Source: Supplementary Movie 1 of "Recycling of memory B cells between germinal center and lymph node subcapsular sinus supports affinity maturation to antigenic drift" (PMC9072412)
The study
The authors immunize mice in the foot or hock, then follow activated B cells of the germinal center lineage in the draining lymph node by flow cytometry, histology and intravital microscopy, and test which guidance cues affect where they go.

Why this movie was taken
It is the live overview of a reactive node. The popliteal lymph node of an anesthetized Cγ1Cre mTmG mouse (ACKR4 +/+, the normal genotype) is imaged by multiphoton microscopy 8 days after immunization with NP-CGG in alum. Green: eGFP, switched on permanently by Cγ1-Cre in B cells after T cell-dependent activation; it shows the germinal center and other activated B cells. Blue: injected CD169 antibody, labeling subcapsular sinus macrophages and so the location of the sinus. Red: mTomato-expressing stroma. Grey: second harmonic signal, indicating the capsule. Single panel; 46 frames over 30 min by the printed clock (about 40 s apart). Scale bar 100 µm.

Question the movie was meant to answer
Where are the eGFP-positive B cells in the living node, and do they move, and if so where and in which directions?

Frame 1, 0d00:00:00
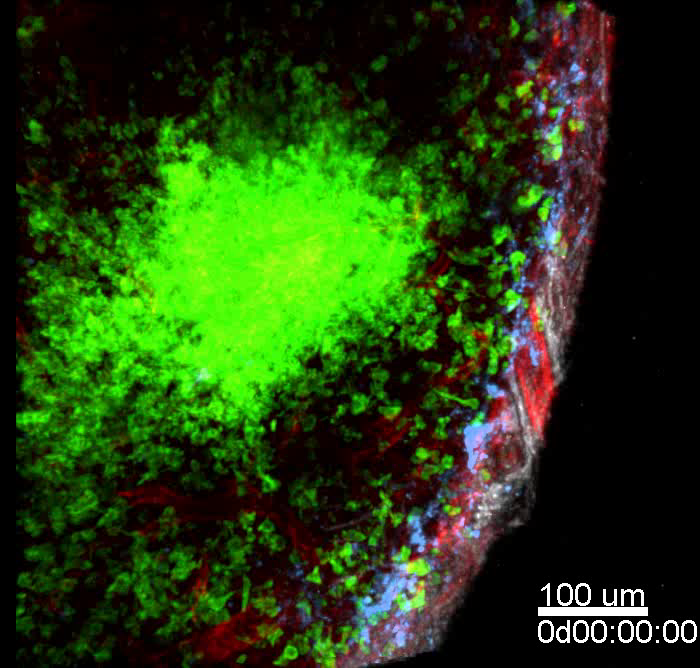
The draining lymph node is in a mature B cell response eight days after immunization. Antigen-activated B cells that receive T cell help switch on Cγ1-Cre and keep eGFP permanently, so the reporter records past activation rather than current fate; germinal center B cells, memory precursors and plasmablasts could all carry it. In germinal centers, B cells are known to divide, mutate their receptors and compete for antigen and T cell help, and some leave as memory or plasma cells.

Here, eGFP-positive cells pack into a germinal center roughly 250 µm across, too dense to resolve most individual cells. Many others lie outside it, thickly along the flank away from the capsule and more sparsely toward the subcapsular sinus, which CD169-positive macrophages mark beneath the collagen of the capsule. Some bright eGFP-positive cells sit directly among these macrophages, though whether they are inside the sinus or just beneath it is unclear in this view. mTomato-positive strands, probably vessels and other stroma, cross the surrounding tissue.

One cell near the sinus is drawn out with a swollen end, and several neighbors are irregular, shapes that suggest crawling. A single frame cannot show direction, so the movie must test whether activated B cells travel between germinal center and sinus, or along the sinus.

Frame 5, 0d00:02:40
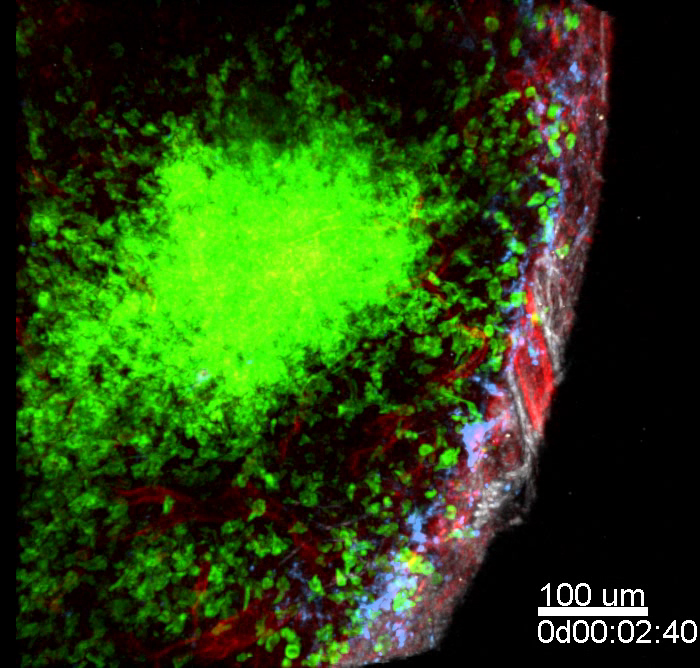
The activated B cells outside the germinal center are on the move. Within 2 min 40 s, eGFP-positive cells between the germinal center and the sinus change shape and regroup, as do those among the CD169-positive macrophages, while the macrophage band and mTomato-positive strands keep their layout. Changes in cell position against this fixed framework point to active crawling, probably actin-driven and guided by chemokines or other attractants, although a slight change in imaging depth may account for some cells appearing or vanishing.

Motility is uneven: a cell beside the strand at the germinal center edge stays within about a cell diameter as it goes from round to elongated. The drawn-out cell near the sinus also stays close to its starting place, so its shape alone was weak evidence of travel.

The germinal center keeps its overall outline, which does not exclude rapid movement inside it or balanced entry and exit. No shared direction toward or away from the sinus is evident yet.

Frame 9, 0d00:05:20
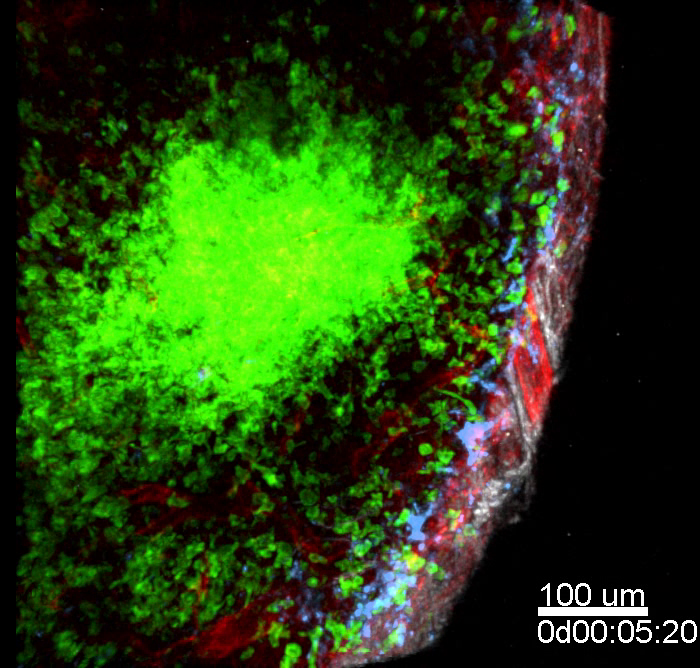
Activated B cells keep crawling outside the germinal center, and individual cells now show how unevenly they move. An eGFP-positive cell lying over an mTomato-positive strand, on the germinal center's deep side, shifts gradually along it by roughly 10 µm in 2 min 40 s, becoming rounder and then elongated. This is slow compared with the roughly 5-10 µm/min often reported for B cells in lymph nodes. A nearby cell on the same strand reshapes almost in place. The strand is probably a vessel or other stroma; the cell may be using it as a path or merely overlying it.

Close to the sinus, a thin, drawn-out eGFP-positive cell remains anchored in the same area, so it is probably probing or squeezing locally. CD169-positive macrophages stay put as B cells rearrange around them.

The germinal center's sinus-facing edge looks slightly thinner, but a small depth change could explain this, so it is not evidence of exit. Short, individually directed movements still add up to no visible shared flow.

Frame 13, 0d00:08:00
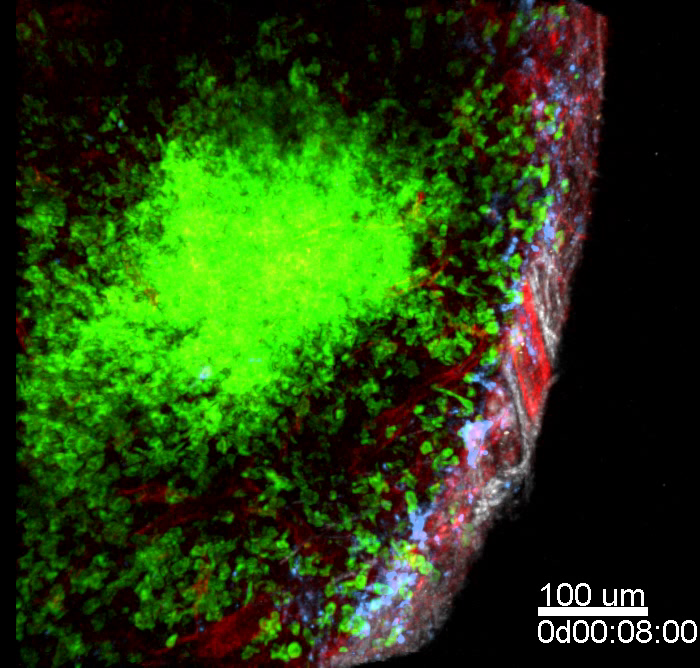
Activated B cells between the germinal center and the sinus keep exchanging places and shapes, but individual cells still differ sharply in how far they go. Most neighbors regroup within 40 to 80 s, whereas a rounded eGFP-positive cell at the sinus end of an mTomato-positive strand, beside CD169-positive macrophages, barely moves for more than a minute. It may be pausing on an adhesive or antigen-bearing contact, though this view cannot show contact. Among the macrophages, another eGFP-positive cell appears to lengthen roughly parallel to the sinus, which hints at crawling along it but is not yet a track.

The thin, drawn-out cell near the sinus has kept its shape and place for eight minutes. That is unusual for a crawling B cell, so it may be tethered, or even not a B cell.

The germinal center's sinus-facing edge does not recede steadily, which further weakens any case for bulk exit. Some stromal strands look clearer, probably through a small depth shift, so cells that appear or vanish should not be counted as arrivals or departures.

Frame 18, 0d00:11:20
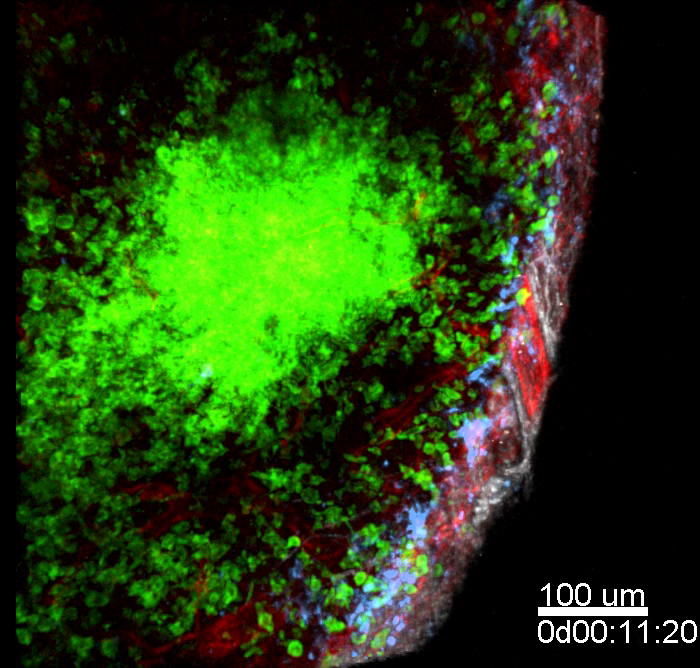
Activated B cells keep roaming the tissue between germinal center and sinus, and the thin, drawn-out cell near the sinus has at last begun to travel. From 8:40 its swollen body slides along its own thin process, away from the CD169-positive macrophages and toward the germinal center, covering roughly 16 µm by 11:20 as the process shortens. This fits a crawling cell that had extended inward and then pulled its body after it; it weakens the earlier ideas that it was tethered or not a B cell.

On the sinus side of the deep stromal strands, a bright, rounded eGFP-positive cell stays recognizable from 8:40 and shifts by less than a cell diameter. Such uneven motility could reflect pauses on stroma or other cells, or differences in activation state.

Farther along the macrophage band, eGFP-positive cells lie elongated parallel to the capsule and begin to shift along it. Past the macrophages, another eGFP-positive cell becomes clear at the end of the mTomato-bright structure by the capsule and remains there to 11:20. It may have moved a few micrometers from the macrophage band, but overlap in depth prevents calling this entry into the sinus.

The germinal center keeps its outline, and no common direction emerges.

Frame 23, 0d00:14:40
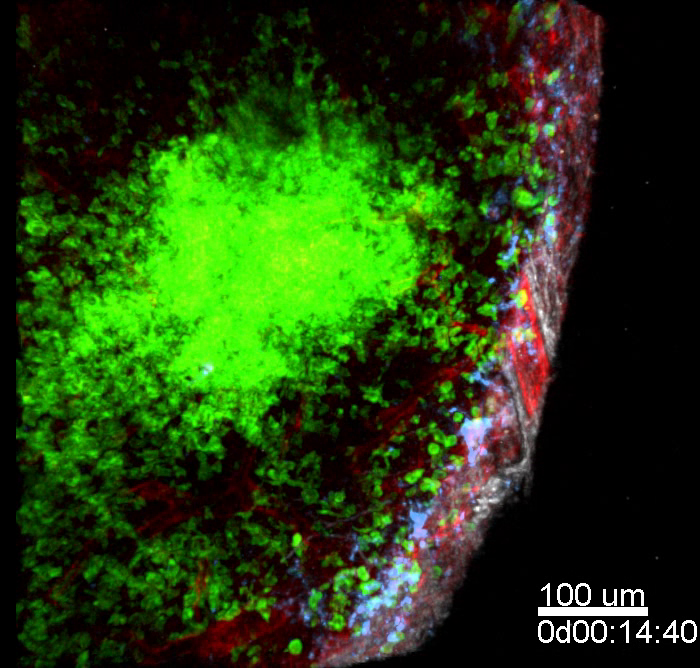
Activated B cells now show sustained travel along the sinus. Among the CD169-positive macrophages, one eGFP-positive cell moves parallel to the capsule by roughly 23 µm from 11:20 to 14:40, about 7 µm/min, and a second ahead of it moves about 11 µm the same way, away from the mTomato-bright capsular structure. The macrophages beside them shift far less, so this is movement over the band, not tissue drift. The cells may be crawling on macrophages or the sinus floor, or inside the sinus; the projection cannot separate these.

The formerly drawn-out cell near the sinus continues inward by about 11 µm and is compact and rounded by 14:40, so its long process was a temporary shape.

Other activated cells stay put. The eGFP-positive cell by the mTomato-bright capsular structure remains within about a cell diameter for another 3 min 20 s. A round cell between an mTomato-positive strand and the nearby macrophages, close under the capsule and far from the germinal center, also holds position.

On the germinal center's deep flank, cells change neighbors around a nearly stationary CD169-antibody-positive spot, perhaps a macrophage or antibody-bearing debris. Directions therefore differ between individual cells, with no stream toward or away from the sinus.

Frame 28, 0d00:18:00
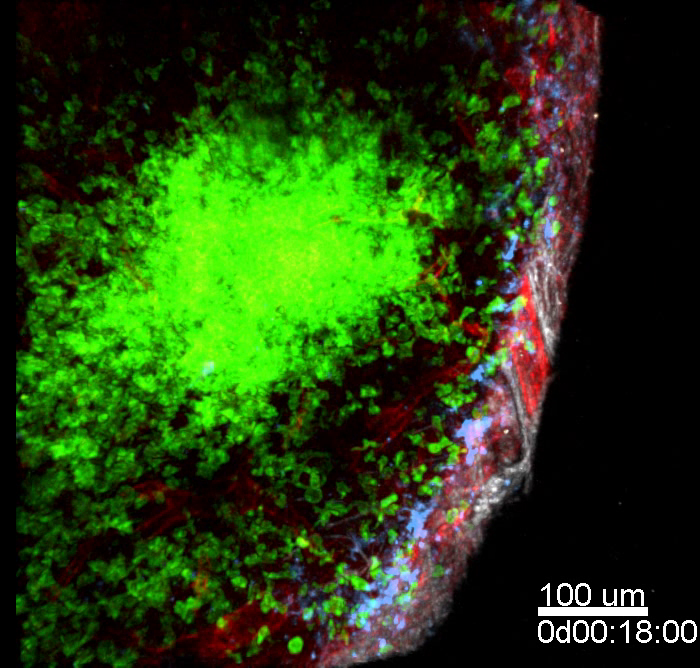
Activated B cells begin to gather beside the sinus macrophages. The cell that had been drawn out, rounded and fairly isolated at 14:40, is joined by neighbors from about 16:40, and by 18:00 several eGFP-positive cells form a compact cluster close to CD169-positive macrophage arms. The cells may be converging on antigen or another local attractant, or meeting by chance where paths cross; contact is not resolved.

Along the sinus, the leading one of the two traveling cells keeps going the same way, by roughly 14 µm from 14:40 to 18:00, while the second merges with neighbors and cannot be followed.

The bright cell on the sinus side of the deep strands shows that a nearly stationary cell can still be active. After staying compact until 16:00, it lengthens and tilts by 16:40 yet shifts by less than a cell diameter, so it is probably remodeling its actin cortex without breaking away. The round cell close under the capsule hardly changes.

On the germinal center's deep flank, the branched mTomato-positive strand holds its form while cells along it regroup. The dark gaps they open and close are probably filled with lymphocytes lacking eGFP. No direction toward or away from the sinus is shared.

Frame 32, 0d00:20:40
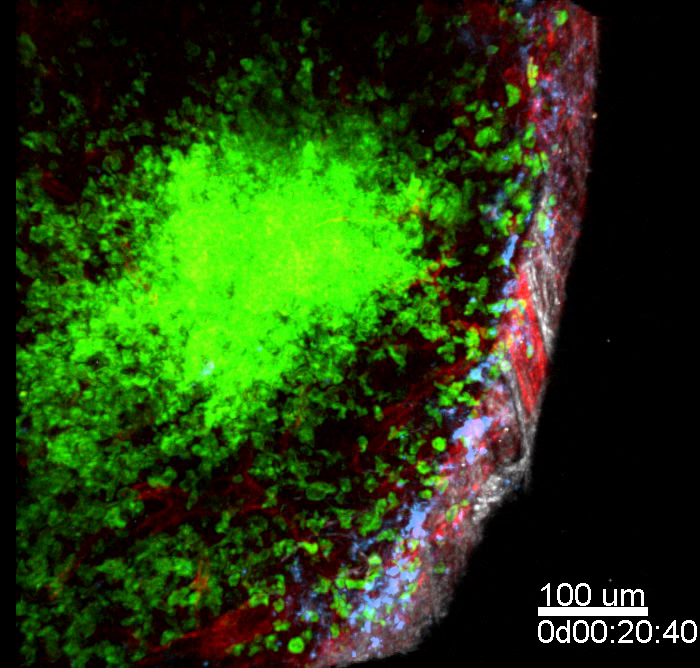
The B cell cluster beside the CD169-positive macrophages reaches its greatest extent, roughly 40 µm across at about 20:00. Its members keep changing outline, so it is an active crowd rather than a fixed clump; cells could be sharing a macrophage surface or simply crossing paths.

At the deep edge of the germinal center, a small group of bright eGFP-positive cells lay partly separated from the center by dark gaps at 18:00. By 20:00-20:40, eGFP-positive cells bridge much of that space, forming a short tongue, while the nearby CD169-positive spot moves little. The tongue could form by cells leaving, joining or merely closing ranks, so it does not show exit. Within the center, a small eGFP-poor spot may be an unlabeled cell, such as a helper T cell or macrophage.

The cell traveling along the sinus slows and dims, perhaps changing depth. The bright cell on the sinus side of the deep strands, after a long pause, starts to stretch toward the sinus and has moved about 8 µm by 20:40. Beside the macrophages, another bright, rounded cell becomes distinct by 20:00; rounding can accompany a pause or precede division, but no division is seen. The round cell close under the capsule still holds position.

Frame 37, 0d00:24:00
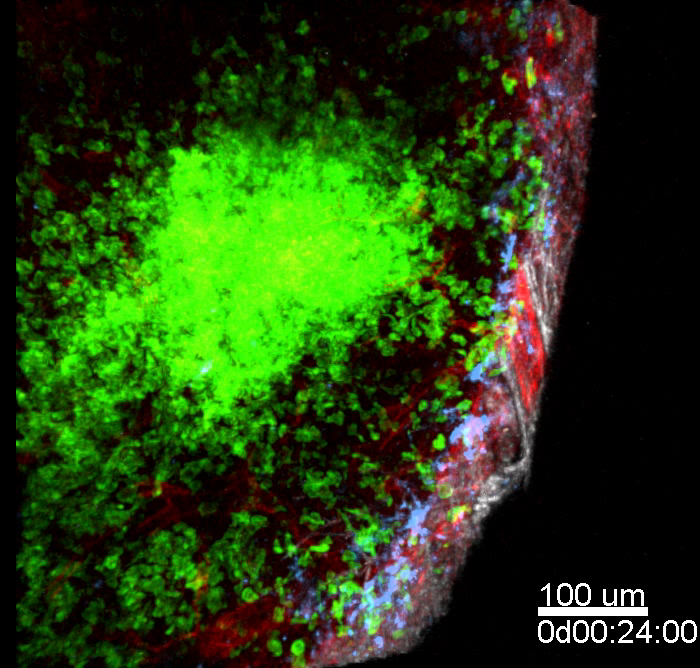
The B cell gathering beside the sinus macrophages loosens again. From 20:40 to about 22:00 the cluster shrinks by roughly a third as its cells spread into separate elongated shapes, so whatever drew them together held them for only a few minutes. By 24:00 more eGFP-positive cells overlap the neighboring macrophages next to the mTomato-bright capsular structure, a possible second gathering.

Along the germinal center's deep border, cells keep crawling past one another without obvious gain or loss of mass. The short eGFP-positive tongue stays attached beside the CD169-positive spot; its tip breaks up and closes again without advancing or detaching, which weakens any reading of it as exit. Around the branched mTomato-positive strand, B cells thin out from about 22:40, exposing its arms, while one eGFP-positive cell stays on an arm and turns compact and bright by 23:20. It may be adhering there while neighbors crawl off, although a small depth shift could also thin the crowd.

The bright cell that left its pause continues slowly toward the sinus. The rounded cell beside the macrophages loses its roundness but does not divide, so a pause fits better than mitosis. The round cell close under the capsule stays. Individual directions differ, and no stream appears.

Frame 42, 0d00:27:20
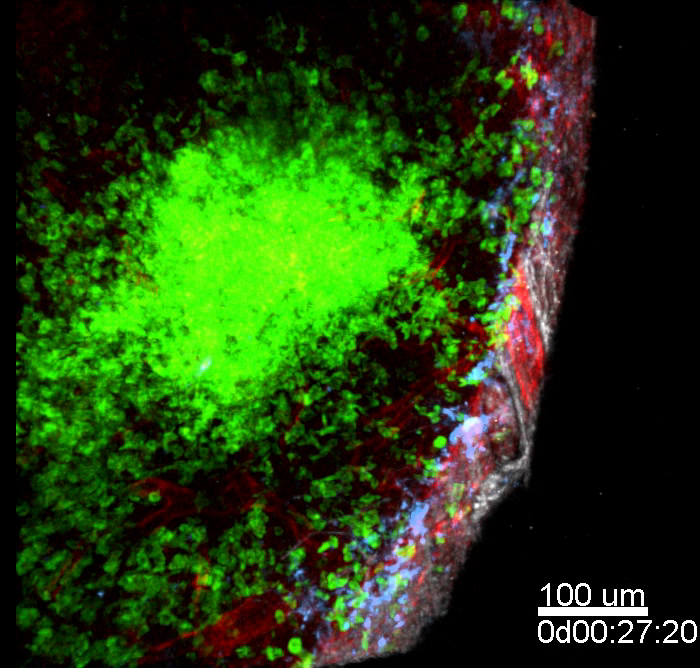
Individual activated B cells between the germinal center and the sinus now travel in opposite directions. The bright cell that left its pause on the sinus side of the deep strands, stretched along its path, moves another 10 µm or so toward the macrophages. Where cells crowd against the macrophages by the mTomato-bright capsular structure, a thin eGFP-positive process spans toward a cell lying inward at 26:00-26:40 and is gone by 27:20. This is probably a cell pulling away from the sinus toward the germinal center with a trailing tail, although overlapping cells could mimic it. Opposed journeys like these would cancel in any bulk view, which may be why no shared flow appears.

At the germinal center's deep edge, the short tongue breaks up by 27:20 into less compact cells around its former tip. No detached group travels away, so local reshuffling remains a better explanation than organized exit. A large, round eGFP-positive cell clear just beyond the tongue at 24:40 changes shape by 25:20 and is then lost in the crowd.

Around the branched mTomato-positive strand, cells stay sparse, and its arms show paired edges, as a vessel would. One eGFP-positive cell remains on an arm, compact and rounded from 26:00, consistent with adhesion, although contact is not resolved.

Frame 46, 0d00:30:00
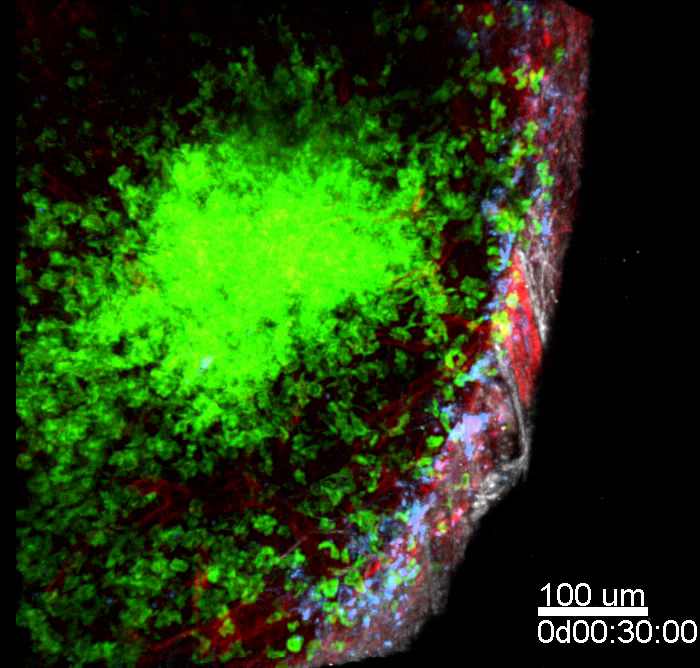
Activated B cells keep trading places between germinal center and sinus, and one reaches a stromal strand as it heads outward. This eGFP-positive cell moves roughly 25 µm toward the sinus from 26:00 to 30:00 and ends drawn out along an mTomato-positive strand, so stroma may be guiding it. On the germinal center's sinus-facing flank, a dense eGFP-positive cluster loosens into separate rounded and elongated cells, exposing mTomato-positive strands; crawling probably opens these gaps, though a slight depth shift could help.

At the macrophage edge, a bright cell distinct by 28:40 stays within about a cell diameter and looks ring-like by 30:00. It may have curled, but eGFP in mTmG mice is membrane-targeted (PMC10453067), so a cell outline can also look like a ring. More eGFP-positive cells overlap the margin of the mTomato-bright capsular structure, but that structure has shifted inward over the cell-rich zone, so this is not evidence of sinus entry.

The round cell close under the capsule and the compact cell on the branched strand both still hold position.

Over 30 min, activated B cells occupy the germinal center, its surroundings and the macrophage-lined sinus region. Outside the center, single cells move toward the sinus, away from it and along it, without net flow.

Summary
In a reactive lymph node, B cells activated with T cell help keep eGFP whether they become germinal center, memory or plasma cells. Here they form a dense germinal center, a broad surrounding population that is thickest on the flank away from the capsule, and a scattered population among the CD169-positive macrophages at the sinus.

From 0:00 to 30:00 the germinal center keeps its overall form while cells outside it crawl unevenly. A drawn-out cell near the sinus stays about eight minutes, then pulls its body roughly 27 µm inward by 14:40 and rounds up. Two cells travel along the macrophage band in the same direction from about 10:00, each covering some 30 µm. B cells gather beside macrophages from 16:40, most densely near 20:00, and loosen by 22:00. A bright cell pauses by a strand until about 17:20, then moves some 25 µm toward the sinus. One round cell close under the capsule barely moves throughout. A tongue on the germinal center's deep border forms by 20:40 and breaks up by 27:20, with no group seen leaving.

The outer capsule edge shifts inward by roughly 20 µm in places and the macrophages by about 9 µm, so both are stable references only over short intervals.

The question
Location is clear in every frame: eGFP-positive B cells occupy the germinal center, its surroundings and the macrophage-lined sinus region. Whether the latter lie inside the sinus is unresolved in this projection; cells overlapping the mTomato-bright capsular structure at 14:40 and 30:00 could be above or below it.

They do move. Single cells go toward the sinus (17:20-30:00 and 26:00-30:00), inward from it (8:00-14:40, and probably 26:00-27:20) and along it (10:00-19:20), at up to about 7 µm/min with long pauses. These opposite journeys give no shared flow: average displacement along the germinal center-sinus axis is close to zero. The authors' hand tracks on a longer version of this same recording (Supplementary Movie 2) also run both ways. I followed no cell all the way from germinal center to sinus or back, and inside the center cells are too dense to follow, so how often full round trips occur needs three-dimensional tracks.

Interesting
1. A round eGFP-positive cell between a strand and the macrophages, close under the capsule, stays within a few micrometers from 0:00 to 30:00. It could be a plasmablast, an adherent cell or a dying one. During memory recall, Blimp-1-positive cells near subcapsular macrophages are rounded and largely immotile (PMC6105623), which makes plasmablast attractive but unproven. A Blimp-1 reporter and a death dye would separate these.

2. B cells gather beside sinus macrophages for about five minutes and then disperse. Memory B cells in other work slow near these macrophages and contact them serially (PMC6105623), so the gathering could be antigen sampling, but it could also be chance crossing of paths. The event is clear, its cause a guess. Labeled immune complexes and three-dimensional contact times would test it.

3. A CD169-antibody-positive spot persists at the germinal center's deep border, far from the sinus. It could be a macrophage, perhaps clearing dead B cells, or antibody-bearing debris. Its presence is clear; its nature is not. Staining the same site for CD68, MerTK and apoptotic material would test this.

